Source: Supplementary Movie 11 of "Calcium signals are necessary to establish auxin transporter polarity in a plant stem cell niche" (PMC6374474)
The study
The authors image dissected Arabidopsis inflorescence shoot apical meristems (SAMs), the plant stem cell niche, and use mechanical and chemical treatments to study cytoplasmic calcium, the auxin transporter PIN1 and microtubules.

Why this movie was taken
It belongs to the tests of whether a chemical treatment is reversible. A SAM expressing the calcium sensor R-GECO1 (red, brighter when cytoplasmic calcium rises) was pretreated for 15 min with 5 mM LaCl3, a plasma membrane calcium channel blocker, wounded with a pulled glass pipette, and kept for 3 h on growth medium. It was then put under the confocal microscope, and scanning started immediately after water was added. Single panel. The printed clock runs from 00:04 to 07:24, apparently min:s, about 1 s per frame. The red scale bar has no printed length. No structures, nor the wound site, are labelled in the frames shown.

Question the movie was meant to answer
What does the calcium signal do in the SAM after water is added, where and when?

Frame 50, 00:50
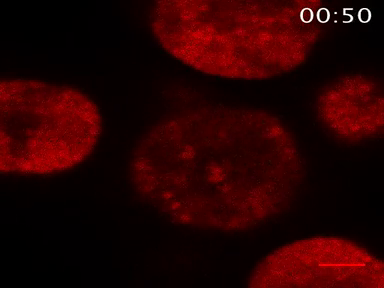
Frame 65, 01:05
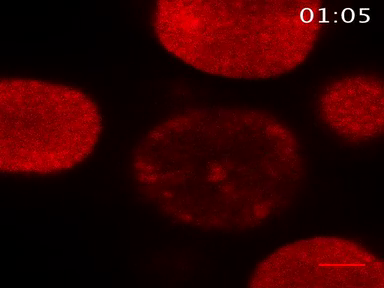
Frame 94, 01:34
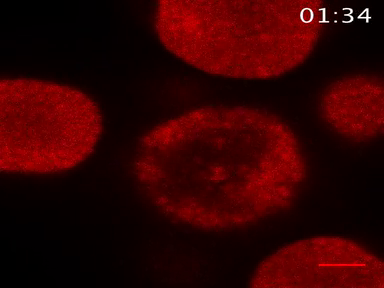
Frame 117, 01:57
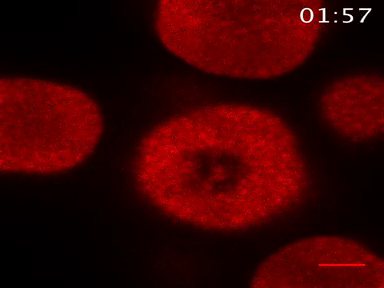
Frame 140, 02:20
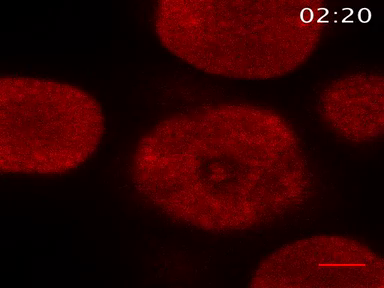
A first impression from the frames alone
Second rise closes inward as a ring and stops at a core left dark by the first rise too. Flank foci merge into a ring by about 01:44. The ring narrows the dark interior at 01:57 and 02:09 but never fills the zone around the central spot. The first rise (00:17) also left a dark core there. A repeated stopping place suggests a fixed boundary in excitability, coupling or tissue state. The stem cell niche lies in the centre of the dome, so a less excitable central zone is possible. A wound scar at the same place is an equally good guess.

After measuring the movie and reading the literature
Calcium rise spares a probable wound at centre
After water was added to one wounded plant shoot tip, both calcium rises lit the dome except a patch about 19 micrometres wide around an unchanging bright spot, most likely the cells killed earlier by the glass needle and not a quiet zone of stem cells.

The test that would settle the cause, a LaCl3-treated, unwounded dome washed in the same way, is not in the paper; a reviewer asked for such a control. The wound's place in this movie is not recorded either. What follows separates what is seen from what is inferred.

Seen: in one shoot tip, both calcium rises after water leave out the same central patch. At the second peak the surrounding tissue brightens 3.4-fold and the patch 1.6-fold, and none of 78 discs elsewhere gains so little. The deepest part rises by about a tenth of the ring's rise, an amount blur could supply. The patch is about 19 µm across, and its two outlines overlap more than chance (IoU 0.56, 1.8% of random placements), though one alignment gave only 0.49. The bright spot inside ignores both rises. The front is lopsided, not a neat ring.

Inferred: the patch is the wound. Cells were killed with a glass pipette three hours before. The paper's own pictures of ablated domes hours later show a small bright remnant in a dark area of similar size by eye, with and without LaCl3, most of them made by laser. In the sister BAPTA movie the wound is plainly visible and off centre. At the first rise it gains 1.4-fold, against at least 2.9-fold in all 202 discs away from it, while the middle of the dome more than triples. Two things weaken this: the wound rim is already bright at rest, and at the second rise the contrast depends on the baseline chosen.

Undamaged centres respond in both clean cases: seven of seven spontaneous oscillations in Movie 1 and the side-wound wave in Movie 7. Movie 10 also fills from a ring, but its focus jumps just before, so I do not count it; Movie 8 has a fresh central wound. In the main movie the left primordium's dark centre fills by 01:05, so a dark middle can be a passing stage.

I put the wound at about 88% and a stem-cell barrier at about 3%. A barrier that appears only after LaCl3 is untested. A collar of living but silent neighbours also stays open, at about 10%: the patch keeps some resting light and a weak rise, but blur and the spot could explain both.

The paper prints this sample with the dark core and says such transients start away from ablated regions. It does not describe the spared patch in the passages read. The nearest other paper opened, on root ablation (PMC12187931), follows waves leaving a fresh wound. That a calcium rise skips killed cells is ordinary, so interest is low.

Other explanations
(1) Stem-cell zone of low excitability or coupling: about 3%. For: central, repeats in both rises. Against: 2 of 2 undamaged centres respond (Movies 1 and 7), and in Movie 12 the dome centre rises while the off-centre wound lags. Not excluded: a barrier that exists only after LaCl3. (2) A collar of live but silent cells (sealed, refractory or holding residual La3+) widening the core beyond the dead cells: about 12% as an addition to the wound, about 4% alone. For: resting brightness of the core and a weak rise. Against: blur and spill from the spot could give both; dark areas around remnants in Fig. 2 are of similar size by eye. (3) Section depth or a pit at the apex: about 5% alone. For: the focus or tissue shifts and the section widens; unwounded primordia also go through a dark-centred stage. Against: the left primordium's dark centre fills (64-74 units at frames 29-41 to 137-154 at 65; 1 of 1 primordium measured properly), and simple dimness does not lower gain. (4) Clipping or bleaching: under 1% (the spot decays slowly while the ring rises and falls).

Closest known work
PMC6374474 (source, opened: checks and figures): same sample, same two rises, and initiation away from the wound is stated; what is left is only a measurement that the rise skips a central patch, in 1 SAM. PMC12187931 (opened at passages): calcium waves leaving laser-ablated root cells with GCaMP3; same theme of calcium around killed cells, but the fresh wound is the source, the organ is root, and no later wash is tested in the passages read. PMC5371771 (title and opening only): plasmodesmata in the SAM, a lead for rival 1 and not a test. That dead cells cannot raise cytosolic calcium is established knowledge.

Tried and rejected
A check: dome segmentation merged with neighbours, and the spot window was wrong; discarded. A check: spot tracker failed at frame 117; fixed-centre bands used instead. A check: spot alignment of the two peaks gave poorer overlap (0.49) than mask overlap (0.56), and primordium ratios used misplaced centres; replaced by line samples for one primordium in a check. A check: automatic search at Movie 12's second peak picked a dim flank away from the wound, and its first-peak patch (106 px) covers only part of the wound; replaced by fixed discs in a check. Movie 10 narrowed: between frames 22 and 23 the dome's bright area falls from 10,546 to 3,967 px, so its early ring (78 v 144) may be partly a focus jump. Movie 8 narrowed: a fresh central ablation, not an undamaged centre. My earlier count of 4 of 4 undamaged or fresh centres is therefore cut to 2 of 2 clean cases.

